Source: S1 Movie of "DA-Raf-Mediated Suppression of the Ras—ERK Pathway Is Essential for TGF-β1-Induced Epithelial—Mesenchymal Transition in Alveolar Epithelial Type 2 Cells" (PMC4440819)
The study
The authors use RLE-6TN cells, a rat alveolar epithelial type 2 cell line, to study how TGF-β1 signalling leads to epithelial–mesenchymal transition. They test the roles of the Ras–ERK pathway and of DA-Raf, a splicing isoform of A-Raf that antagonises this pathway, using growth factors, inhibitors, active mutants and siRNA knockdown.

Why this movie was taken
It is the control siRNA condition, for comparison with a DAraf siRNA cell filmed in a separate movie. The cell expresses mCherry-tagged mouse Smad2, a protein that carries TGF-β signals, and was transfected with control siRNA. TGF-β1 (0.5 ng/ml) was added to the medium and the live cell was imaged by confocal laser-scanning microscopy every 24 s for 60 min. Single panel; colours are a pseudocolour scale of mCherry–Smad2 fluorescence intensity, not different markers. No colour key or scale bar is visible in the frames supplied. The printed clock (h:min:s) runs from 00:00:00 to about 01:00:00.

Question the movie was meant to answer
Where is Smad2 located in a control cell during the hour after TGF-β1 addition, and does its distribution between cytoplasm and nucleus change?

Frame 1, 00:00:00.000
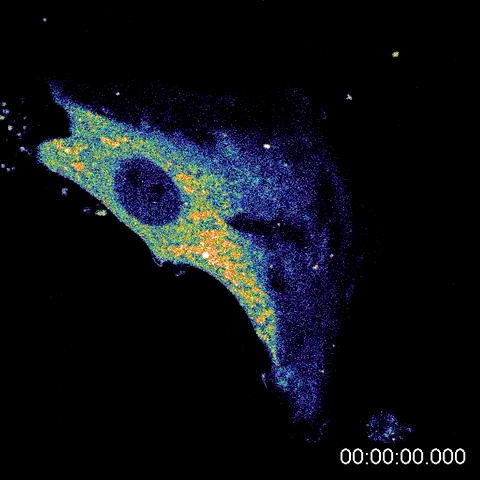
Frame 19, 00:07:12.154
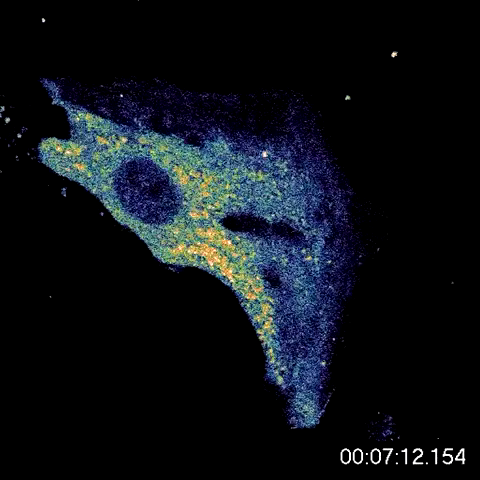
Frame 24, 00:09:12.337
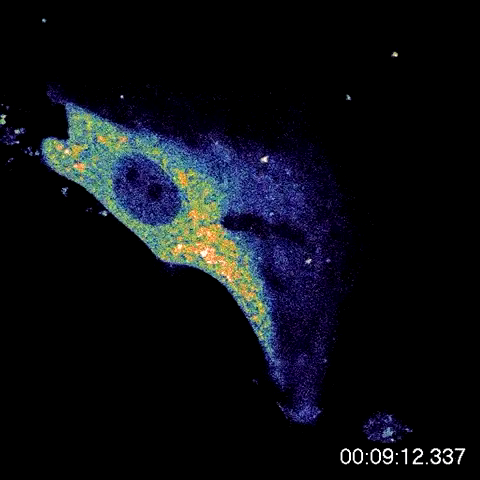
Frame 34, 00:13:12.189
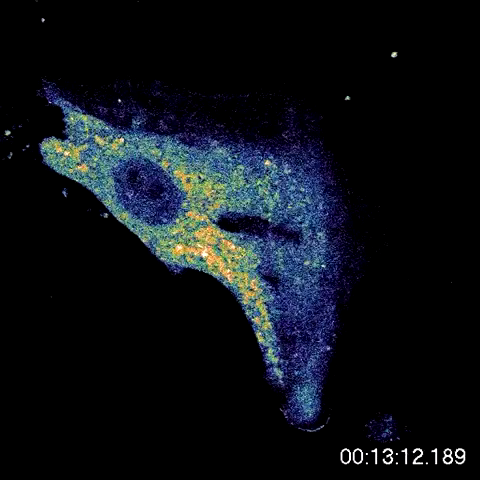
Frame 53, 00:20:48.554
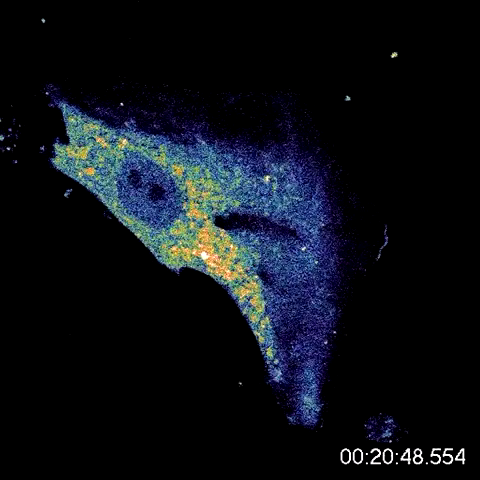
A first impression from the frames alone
Lamellar specks converge on one zone of the lamella, some moving in opposite directions. Seen: following specks across the contact sheets, the speck near the margin opposite the concave edge drifts inward from about 5 to 25 min and then nearly stalls. An outer-lamella speck stays almost still until about 15 min. It then travels steadily the opposite way, roughly a nuclear length, until about 48 min and slows close to the first. A fainter outer speck drifts toward the cell body, and a late speck drifts in from the margin. Free debris outside the cell stays fixed, so this is not stage drift. The notes mention these specks but not their movement. Known: particles on the dorsal surface or coupled to actin are carried centripetally by retrograde flow. Inference: the lamella may have an inward, converging cortical flow or contraction whose pattern changes 15–25 min after TGF-β1, although its main margin barely advances. Slow vesicle transport is an alternative. Speck identity was followed between sampled frames, not in every frame.

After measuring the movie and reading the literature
Bright specks glide slowly across the thin lamella
In one lung epithelial cell, five bright specks glide slowly through its thin sheet, three of them inward and two mostly along its edge, at speeds that fit the known flow of the cell's actin skeleton, although actin itself was not imaged.

What cannot be tested comes first: there is no actin marker, z-stack, inhibitor, untreated cell or footage before TGF-β1, so neither the carrier nor any effect of TGF-β1 can be established. The only other movie shows a compact cell without comparable specks.

What is seen is real. Five of five specks in one cell travel 17-80 pixels, while two debris spots outside the cell move 1-3. Three of five, A, C and E, move away from the visible edge. B and D do not: B runs mostly parallel to it and D slides along it, then reverses.

The first reader's account needs correcting. A drifts inward until about 20-22 minutes and nearly stalls. B is not still at first; it creeps left, turns upward at about 12 minutes, peaks near 0.54 µm/min and slows after 45 minutes. E is not seen drifting in from the margin. It appears at frame 103, and was missing from all 36 earlier frames from 60 onward with at least as bright a lamella. The meeting in one zone is only partial: A and B close from 130 to 24 pixels, but B and C open from 20 to 53, and the fitted stagnation point lies in the cell body.

The likeliest explanation is ordinary slow transport coupled to the actin cortex. Speeds of 0.02-0.6 µm/min largely match published lamellum flow, and particles on the cell surface are known to travel with actin. Faint features around B (6 of 6) and D (4 of 4) move in the same general direction. E's sudden arrival would suit a particle settling from the medium.

Several results limit this. Neighbouring features agree poorly with A (12 of 18) and C (1 of 5), and some move far more slowly, so the sheet does not flow as one. Only A and B respond to focus as though high in the cell; D and E behave like debris on the glass and C is unclear. Some specks may therefore be granules inside the cell. Motor runs shorter than 24 seconds would be missed.

A flow change at 15-25 minutes is not supported: turns are spread over about 12-22 minutes without a baseline.

The paper reports only Smad2 translocation. Fig 6A shows this cell with the specks unmarked, and its three supplementary tables hold primers. This is an incidental example of a known kind of movement; the separation of one pair, B and C, remains unexplained.

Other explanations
1. Intracellular granules or mCherry-Smad2 aggregates moving with flowing cortex or cytoplasm: about 35%, within the 75% above. For: 3 of 5 specks are not clearly high, B and D share direction with faint features inside the cell. Against: E's sudden appearance; A and B sit high.
2. Slow granule transport not coupled to cortical flow, including tethered or microtubule-linked movement: about 15%. For: poor agreement with neighbours at A and C, separation of B and C. Against: no fast runs; runs shorter than 24 s cannot be seen.
3. Cell translocation and edge contraction, including lateral sliding of D with its edge: about 8% as the main cause. For: D stays 3-9 px from the edge and reverses; the body drifts (0.20, 0.18) px/min and the left tail retracts. Against: body drift is too slow, and opposite to B.
4. Drift, mislinking or focus artefact: about 2%. Excluded for A and B (151/151 frames) and C (148/151) by fixed debris and kymographs; D has gaps (136/151).
TGF-b1-induced change of flow at 15-25 min: about 5% as an added claim. Turns are seen at about 12 (B), 16 (C), 17 (D) and 22 min (A); no baseline, so not testable.

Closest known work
Nearest opened: PMC5299216 (passages): beads on the lamellipodial surface of Swiss 3T3 cells are carried rearward; it states that surface-bound objects move at the velocity of actin and that flow slows in the lamellum. Same: slow rearward transport. Differs: applied beads, drug tests, fibroblasts.
PMC2535565 (passages opened): lamellum flow of 0.05-2.5 um/min in spreading cells, which covers most of our 5-min speeds. Differs: phase contrast and labelled actin.
Not opened (search abstracts): PMC2518865 (virus particles carried by retrograde transport on HeLa protrusions), PMC3410878 (actin speckle flow in epithelial cells).
Left as new: only an incidental example in one RLE-6TN cell, with neighbouring specks B and C separating. None of six searches' hits described it in this cell line; that is weak evidence of absence.

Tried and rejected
Common convergence point in the lamella: rejected. All specks moving away from their nearest edge: my earlier reading, rejected by edge distances, 3 of 5 only. All specks on the dorsal surface: not supported, 2 of 5. Uniform sheet flow: not supported near A and C. Stage drift: rejected. E as a focus effect: unlikely. The local-contrast focus test (A -0.89, B -0.90, C -0.46, D +0.67, E +0.94) agrees in sign except for C, but is biased by background and saturation (A saturated in 83% of frames, B 37%).

